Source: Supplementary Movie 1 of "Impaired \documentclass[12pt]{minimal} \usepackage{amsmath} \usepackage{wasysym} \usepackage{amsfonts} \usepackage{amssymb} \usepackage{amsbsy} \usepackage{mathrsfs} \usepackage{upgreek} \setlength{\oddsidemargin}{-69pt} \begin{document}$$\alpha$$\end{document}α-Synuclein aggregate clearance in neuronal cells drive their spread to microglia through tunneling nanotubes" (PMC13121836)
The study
The authors compare how human neuronal cells (SH-SY5Y neuroblastoma line) and human microglial cells (HMC3 line) handle added α-Synuclein fibril aggregates, looking at lysosomes, autophagy and transfer of aggregates between cells.

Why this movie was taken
It is the control of a lysosome motility test, SH-SY5Y cells without aggregates, to be compared with aggregate-treated cells in other movies. Lysosomes are labelled live with Lysotracker Green (30 min before imaging) and shown in inverted gray, so labelled lysosomes are dark on a light background. The red circles and line are not a fluorescent marker; they appear to be the drawn track of one followed spot. Single panel; spinning disk confocal, 100x objective, 5 optical sections 1 µm apart. The printed clock runs from 00:00:00 to 00:01:19 over 80 frames (1 s per frame), but the methods give 1.537 s per frame and the text says 2 min of tracking, so the true time scale is unsure. No scale bar is visible.

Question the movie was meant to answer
How does an individual lysosome move over time in an untreated neuronal cell?

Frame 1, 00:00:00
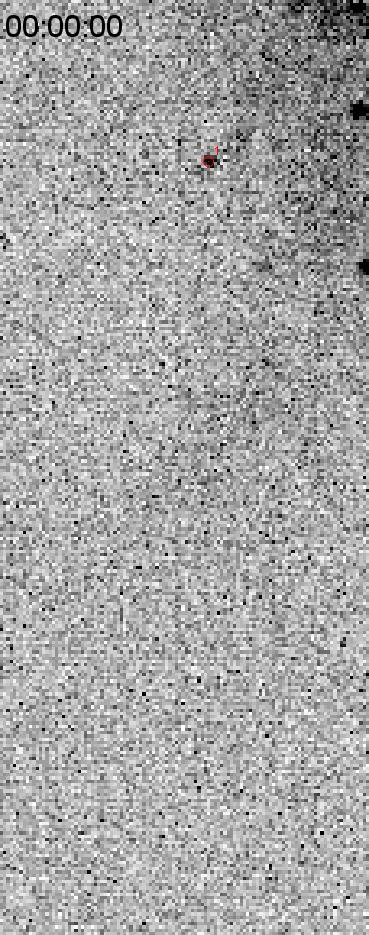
The SH-SY5Y cell keeps its lysosomes acidic with a proton-pumping V-ATPase, and Lysotracker, a weak base, becomes protonated and trapped inside them, so each dark spot marks an acidic compartment (late endosomes and autolysosomes can also be labelled). From other work, lysosomes move along microtubules, carried outward mainly by kinesins recruited through BORC and Arl8 and inward toward the nucleus by dynein-dynactin; between runs they pause, reverse or jiggle, often while tethered to ER or crowded by cytoplasm. This traffic brings lysosomes to autophagosomes and endocytic cargo, and in neuronal cells it serves distant processes as well as the cell body. The experiment asks how one lysosome moves without added α-Synuclein fibrils, giving the baseline for aggregate-loaded cells.

At the start, the followed lysosome is a small, isolated acidic spot, lying apart from larger, strongly labelled compartments at the edge of the field. Diffuse signal thickens toward those compartments, so the cell's thicker, lysosome-rich part probably lies there and the tracked organelle sits in thinner, peripheral cytoplasm; no cell outline or nucleus is visible to confirm this. The spot retains dye, so its lumen is acidic, but one frame cannot say whether it is motor-driven, tethered or diffusing.

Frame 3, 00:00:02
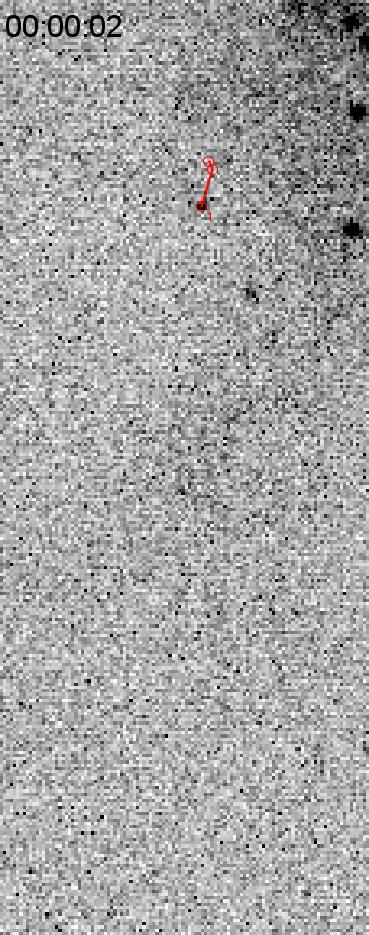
The followed lysosome switches from a small shift to a fast displacement, probably because microtubule motors begin to carry it. It first moves less than its own diameter, then about three diameters within the next frame interval, at an angle to the first step. A nearby large acidic compartment stays almost in place, so stage drift or movement of the whole cell cannot explain the jump. Nothing similar remains at the old position, which supports this being the same organelle, and it still holds Lysotracker, so its lumen remains acidic while it travels.

Diffusion in crowded cytoplasm would rarely carry a lysosome this far so quickly, but one long step does not prove a directed run. The step runs roughly alongside the lysosome-rich region rather than clearly toward or away from it, so kinesin and dynein cannot be told apart. Another large compartment appears beside that region, possibly the one seen lower at the start or one newly arrived; either way, the mobility is probably not unique to the tracked lysosome.

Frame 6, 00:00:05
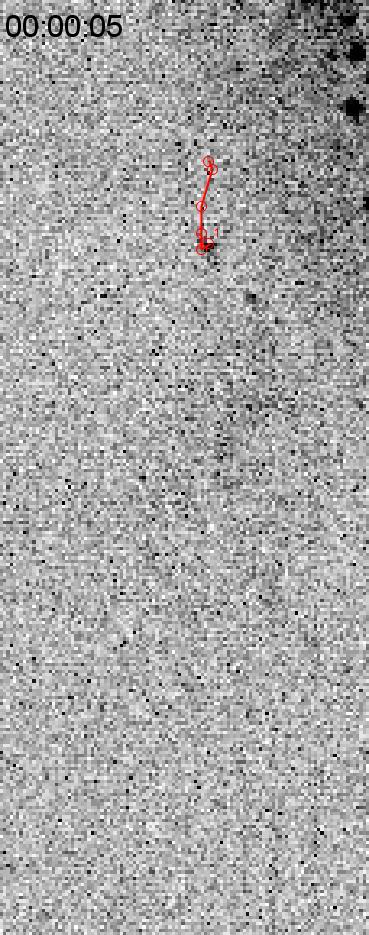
The followed lysosome continues its run and then brakes, the pattern expected when microtubule motors carry it and then lose their grip or meet resistance. After the long step it travels about two more diameters, then just over one, in nearly the same direction, which makes a directed run much more likely than the single jump did. It then shifts sideways and slightly back by less than its own diameter, so it has probably paused, although a brief pull from an opposing motor would look the same. Motor detachment, an ER tether or crowded cytoplasm could each explain the slowing.

A faint acidic spot nearby and the upper large compartment barely move, while another large compartment slides out of view toward the lysosome-rich side. Lysosomes a short distance apart are therefore moving independently, which argues against bulk cytoplasmic flow. Microtubule polarity is unseen, so the motor remains unidentified.

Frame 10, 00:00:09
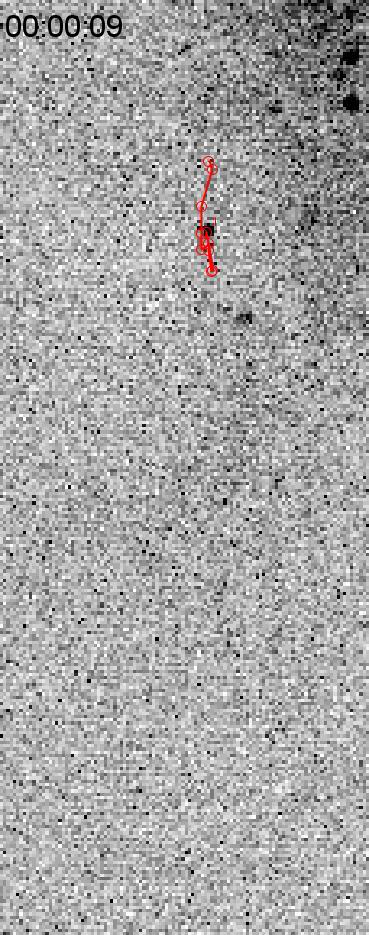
The lysosome resumes its run, stops, then reverses, which is bidirectional transport. After the pause noted earlier it creeps forward, then advances almost two diameters along its original heading, so that pause interrupted the run rather than ending it. It then holds still for one frame interval before moving back about three diameters in the next, a step as long as its fastest outbound one. No spot remains at the turning point, which supports a single organelle, and the large acidic compartments nearby hardly move, so drift cannot explain the reversal.

Because it returns close to its outbound path, the lysosome is probably using the same microtubule or a neighbouring one. In other cells, kinesin and dynein occupy the same lysosome, and reversals follow a change in which one dominates. Switching to an oppositely oriented microtubule, or recoil from a stretched tether, would also fit. The acidic lumen persists throughout; a fainter neighbour looks darker, possibly from a focus change.

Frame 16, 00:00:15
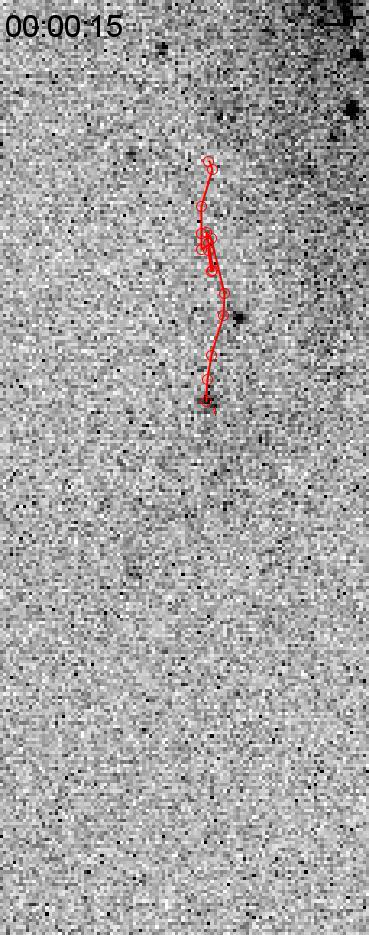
The lysosome abandons its reversal and makes its longest run so far, so the backward step was a brief interruption of transport in one overall direction. After one small shift it jumps about four diameters, passes its earlier turning point, then advances about one and a half to three diameters per frame, ending roughly twelve diameters from where it had retreated. This persistence strongly favours microtubule motors over diffusion, and a lasting tether at the old turning point is now unlikely.

The path curves close to a nearly stationary acidic neighbour, perhaps along a bent microtubule or after a track switch. The lysosome slows as the two almost touch, then leaves with both spots still distinct, so there is no sign of lasting fusion; a brief contact cannot be excluded. It also slows later, away from the neighbour, so contact need not explain the braking.

The run now leads away from the large compartments. If those mark the cell's centre, kinesin is probably winning.

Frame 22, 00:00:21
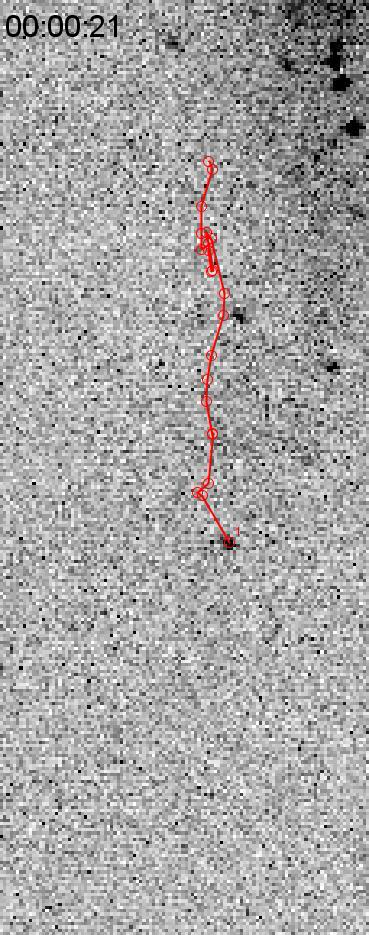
The lysosome keeps travelling in its overall outbound direction, but in bursts, as expected when motors repeatedly engage, stall and re-engage on microtubules. It advances about two diameters, holds still for one frame interval, then moves about three more. Next it veers sideways, almost stops, and leaves at a new angle in one of its longest steps so far. The kink, pause and fast departure together suggest a switch to another microtubule, perhaps at a crossing, although an obstacle or a bent track would also fit. Unlike the earlier pause, this one leads to no long reversal.

Several large acidic compartments shift together by about one diameter in roughly the same direction, while the isolated neighbour beside the track stays put. That is probably slow local movement of the lysosome-rich region, too small and too localised to explain the run. The lysosome is still moving away from that region, which fits kinesin-driven transport if the region marks the cell's centre, and it remains acidic.

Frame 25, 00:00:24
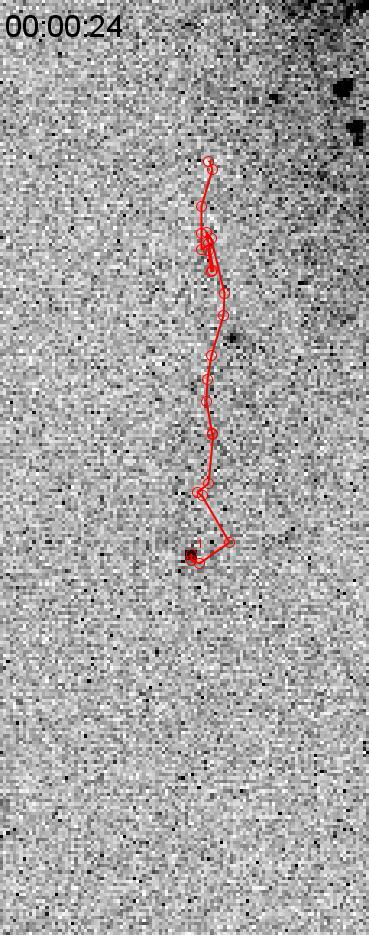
The followed lysosome turns sharply and then stalls, most simply because its motors carry it onto a crossing microtubule and then stop making headway. It travels about three diameters nearly at right angles to its previous step, then makes two shifts of less than a diameter, the last slightly back. Detachment, a tether or opposing motors could each cause the stall. A swing of a flexible microtubule could also produce the turn. This sideways leg adds little distance from the lysosome-rich region, so it says little about kinesin versus dynein.

The acidic neighbour that the lysosome passed earlier now starts moving, advancing about two diameters in the same outbound direction and roughly parallel to the path already travelled. It is slower, and the nearest large compartment hardly moves, so local drift is unlikely. The two organelles probably use the same microtubule or bundle, switching between rest and transport independently. Another isolated acidic spot disappears, perhaps out of focus.

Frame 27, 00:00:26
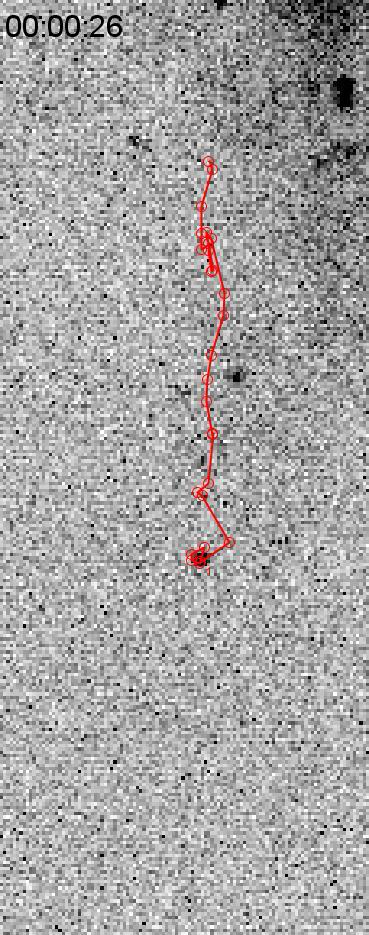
The followed lysosome stays stalled but jiggles locally, as expected if it is loosely tethered, caught in crowded cytoplasm, or pulled by opposing motors. It moves back about one and a half diameters toward its last turn, then returns by just over one, so it makes almost no net progress. This extends the stall noted earlier. The steps are too few to separate confined diffusion from motor tug-of-war.

The acidic neighbour keeps moving outbound, first by less than a diameter and then by about three, so its pace now matches the followed lysosome's faster steps. Transport therefore remains available nearby, and the stall is probably specific to this organelle or site. The neighbour runs more than two diameters to the side of the old path, making a separate, roughly parallel microtubule more likely than the shared one suggested earlier.

Two large acidic compartments draw together and now appear as one elongated body. Docking, fusion or simple overlap in depth would all fit.

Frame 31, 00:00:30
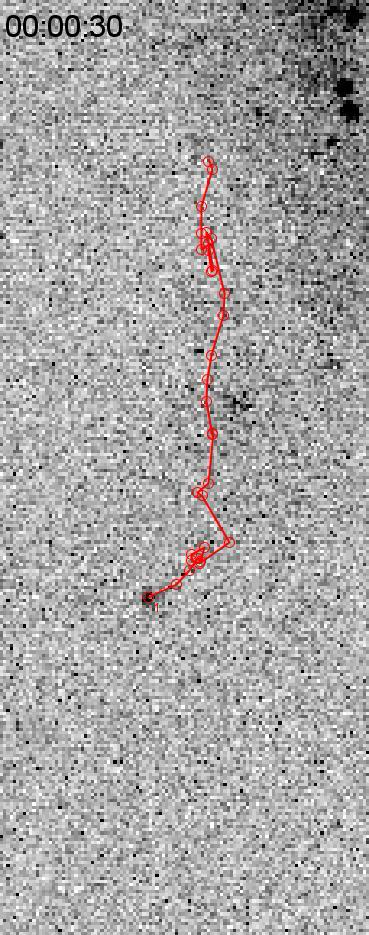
The followed lysosome escapes its stall and accelerates, as expected when a tether or block releases and microtubule motors regain traction. It barely shifts at first, then advances by about one diameter, slightly more, and finally about two and a half. Its last step closely matches the heading of the sideways leg that led into the stall, which favours a pause on one crossing microtubule over a swinging filament. It is again moving away from the lysosome-rich region, still consistent with kinesin if that region marks the cell's centre, and it remains acidic.

The acidic neighbour seems to switch direction too: it moves back toward that region by about two diameters, then a fainter spot appears more than three diameters outbound. That could be a second reversal with defocus, or a different organelle.

The elongated large compartment resolves into two bodies, so the earlier contact was probably overlap or transient docking; complete, lasting fusion is unlikely.

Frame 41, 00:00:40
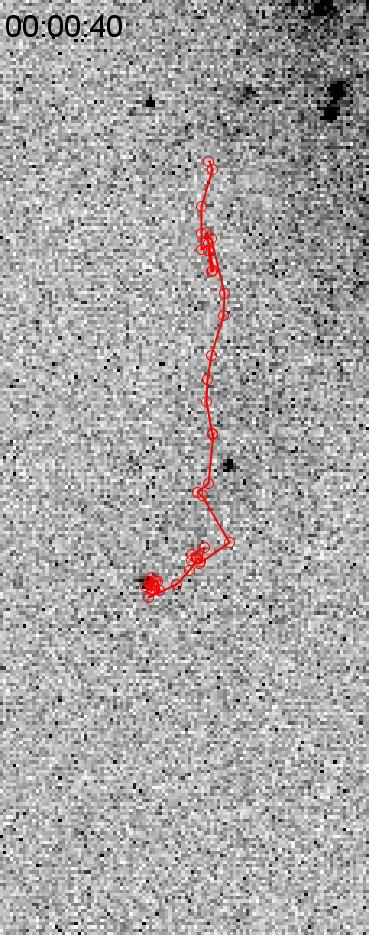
The followed lysosome stalls again, and this is its longest pause so far, as expected when motors disengage or oppose each other, or when a tether or crowded cytoplasm holds the organelle. Straight after its fast step it falls back by about one diameter toward the lysosome-rich region, then jiggles within little more than its own diameter for the rest of the interval. The tightly clustered positions favour confinement over free diffusion, but cannot identify what confines it. It still retains Lysotracker, so stopping does not coincide with obvious loss of acidity.

The neighbouring acidic spot keeps creeping outbound, covering about five diameters with brief hesitations, so transport nearby continues. It now passes within about a diameter of the old path, which weakens my earlier preference for a separate microtubule.

The two large compartments pivot around each other but stay distinct. A small acidic spot also appears near the track's start, either newly arrived or newly in focus.

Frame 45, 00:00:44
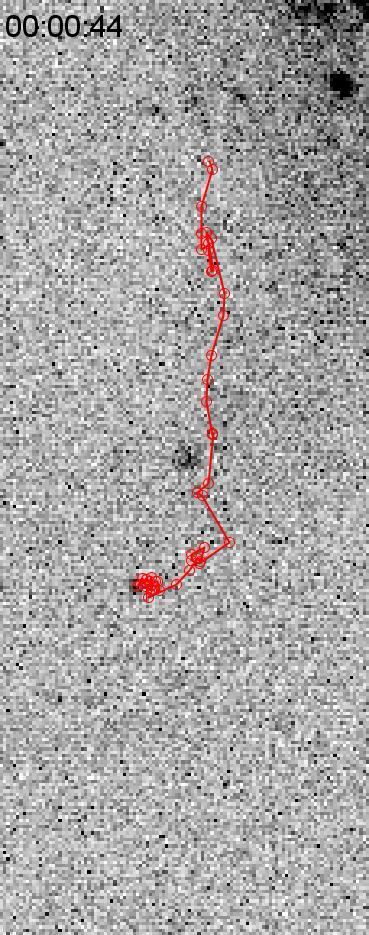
The followed lysosome stays stalled, but its confinement is loose: it jiggles near its stopping point, then ends about one diameter farther along, roughly continuing the leg that brought it there. A flexible tether, a shifting cytoplasmic cage or a weak motor pull could each allow this creep, which is too small to count as a renewed run. It still retains Lysotracker, so the long pause continues without obvious loss of acidity.

The acidic neighbour stops its outbound creep. It moves sideways onto the old path, then back slightly toward the lysosome-rich region, and fades. A blurred spot then appears about three diameters away, across that path, probably the same organelle out of focus, though it could be another.

The two large compartments draw together again, from a touching pair into one compact body. Because they separated after an earlier contact, overlap in depth or docking remains more likely than fusion, unless they now stay single.

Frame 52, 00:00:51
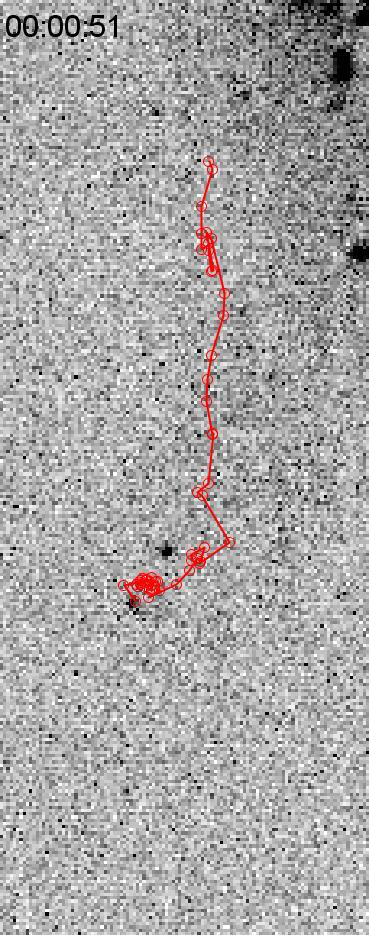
The followed lysosome begins to work loose from its long stall, probably as a tether or crowded site gives way or its motors regain some pull. It jiggles in place for most of the interval, then steps more than a diameter beyond the cluster and turns sharply for another one to two diameters. Two steps on different headings could be a new run starting or just a wider excursion.

The acidic neighbour resumes outbound travel, covering about seven diameters net. It makes one fast step of roughly four, then a backward step of almost two that it regains at once, then a slower approach, so it also reverses while its transport keeps one overall direction. It sharpens as it goes, supporting my earlier reading of the blurred spot as the same organelle out of focus. It cuts past the old path's bend, so it probably uses a different microtubule there.

The paired large compartments briefly separate before overlapping again, which argues further against complete fusion. Another large acidic compartment enters from the lysosome-rich side, so large lysosomes also move.

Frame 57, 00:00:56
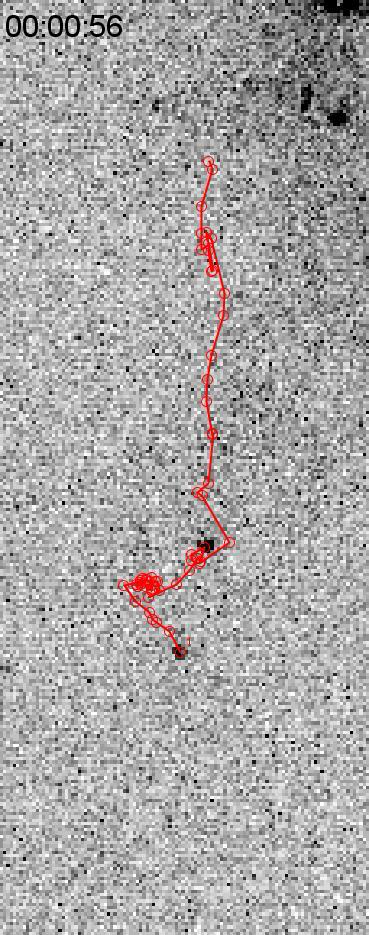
The followed lysosome leaves its long stall in a real run, which settles the earlier doubt: its first two steps away were the start of renewed transport, not a wider excursion. It continues on the heading taken after the sharp turn, slows to less than a diameter per frame, then accelerates to nearly two diameters in the last step, covering about five diameters without reversing. Such straight, persistent travel favours motors regaining traction on a microtubule, probably a different one from the leg into the stall. The lysosome again moves away from the lysosome-rich region, consistent with kinesin, and stays acidic.

The acidic neighbour goes its own way: it backs up about one diameter, hesitates, then moves sideways onto the followed lysosome's old crossing leg, travelling roughly opposite to that lysosome. A shared microtubule with opposing motors would fit.

The overlapping large compartments come apart in opposite directions: one slips back into the lysosome-rich region while the other moves outward, further weakening complete fusion. A fainter, elongated acidic compartment then appears beside the outward one. It is probably a new arrival, although the lost partner returning cannot be excluded. The large compartment that had entered earlier slips out of view again.

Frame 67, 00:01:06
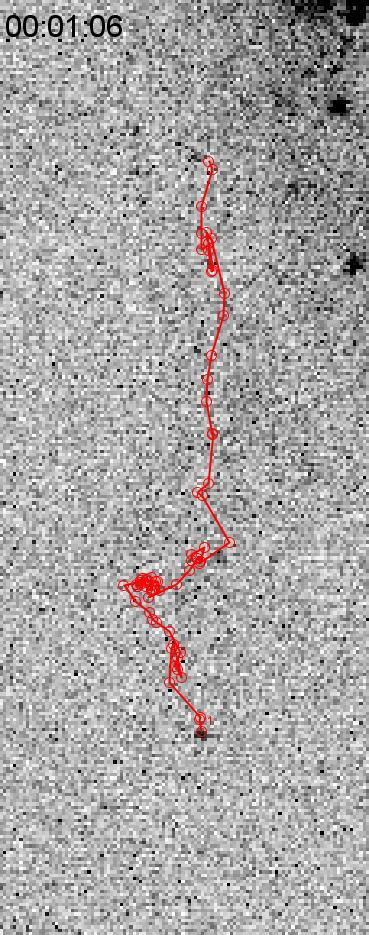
The followed lysosome again reverses before making its main advance, as it did early in the track, so bidirectional transport is recurrent behaviour for this organelle. It moves outbound by about two diameters, falls back nearly three almost along its own path, then retraces that distance. This tight overlap favours one microtubule, or a narrow bundle, with kinesin and dynein alternating, though elastic recoil would also fit. It then leaves at an angle in a fast step of more than three diameters, and slows to about one. It stays acidic and ends farther from the lysosome-rich region.

The acidic neighbour stops travelling and jiggles in place for about ten frames, close to where the followed lysosome first stalled, then fades, probably leaving focus.

The large compartment that had moved outward steps back by about one diameter and then hardly moves. The elongated newcomer instead travels outward, about four diameters of the followed lysosome in its fastest step, and leaves view at the edge, so large acidic organelles can also travel fast and independently. A large compartment then appears farther outbound at the edge. It could be the elongated one, or the compartment that had slipped out of view at nearly that place, so no identity can be assigned.

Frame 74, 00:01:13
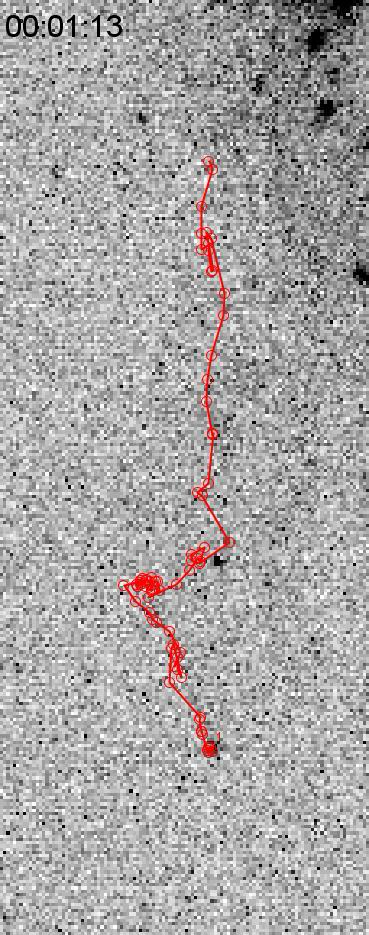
The followed lysosome brakes into another pause, the run-and-stall cycle expected when motors lose their grip or a tether or obstacle holds the organelle. After its last fast run it holds nearly still, slips outbound by about one diameter, then stays at the new site with almost no movement. That short advance shows the first hold was not firm, but too few positions follow to tell tethering from balanced motors. It remains acidic at its farthest point yet from the lysosome-rich region.

The acidic neighbour sharpens again near the old track's corner, which supports my earlier reading that it had left focus. It then shuttles twice: outbound by about two diameters and back to the corner, then outbound by more than two and partly back again. Bidirectional movement is therefore repeated and not unique to the followed lysosome.

A large compartment emerges from the lysosome-rich region, while the one farther outbound drifts slowly toward the edge of view; these separate movements again argue against bulk flow.

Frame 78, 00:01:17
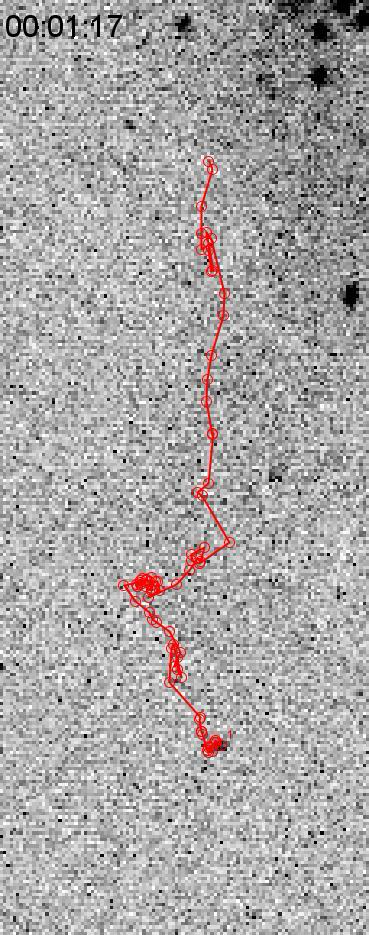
The followed lysosome stays paused at its farthest point, jiggling around a slowly shifting position. It slips sideways and slightly back toward the lysosome-rich region by about one diameter, with no run. That looseness argues against rigid anchoring, but a flexible tether, crowded cytoplasm or weakly opposed motors would all fit. The spot still holds Lysotracker. It looks fainter than early in the track, which focus or the drawn track partly covering it could explain, so a small loss of acidity cannot be excluded.

The acidic neighbour keeps shuttling near the old track's corner, outbound, back, then outbound again by one to two diameters per step, then disappears, probably by leaving focus. Alternating short runs fit opposing motors taking turns; in reconstituted vesicles, the tug-of-war itself occurs in the pauses between runs (PMC10662051). A faint acidic spot appears in the last frame more than eight diameters back toward the lysosome-rich region, too far for one step at the pace seen so far, so it is probably a different organelle.

The large compartments go separate ways. The outer one barely moves at first, then advances outbound, coming away from the edge of view it had been drifting toward. The upper one holds still, then jumps back into the lysosome-rich region in the last step, probably pulled by dynein if that region marks the cell's centre. Another enters from beyond the field and settles.

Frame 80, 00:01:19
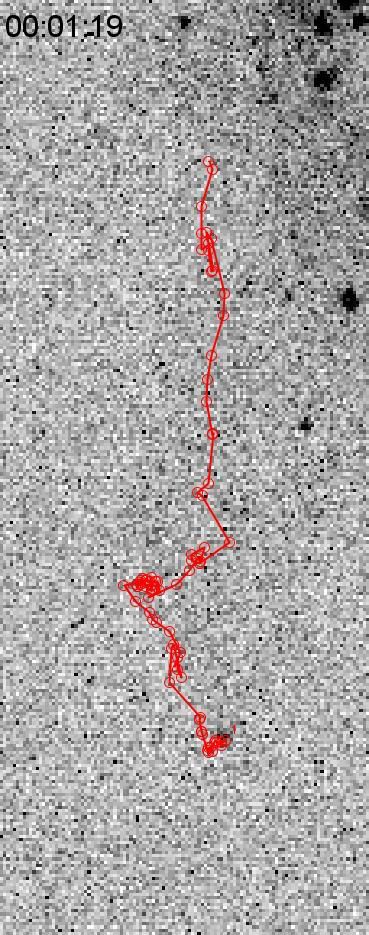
The followed lysosome ends the movie still paused, creeping about half a diameter without starting a run. A flexible tether, crowded cytoplasm or weakly opposed motors remain possible, and the spot still holds Lysotracker.

The acidic neighbour is not seen again near the old track's corner. The faint spot that appeared far from it moves another four to five diameters toward the lysosome-rich region, then stays put and sharpens. If these are one organelle, the fast, directed step favours a motor-driven run, probably by dynein. It is probably not the neighbour, which would have had to cross about thirteen diameters in two frames, so this says little about where the neighbour went. The two large compartments nearby move too little for drift to explain the step.

Over the whole track, this untreated cell's lysosome travels roughly forty diameters net outward in short runs separated by pauses, turns and reversals, consistent with mostly kinesin-driven transport if the lysosome-rich region marks the cell's centre. With the time scale unsure and no scale bar, speed cannot be stated, and one lysosome cannot represent the population.

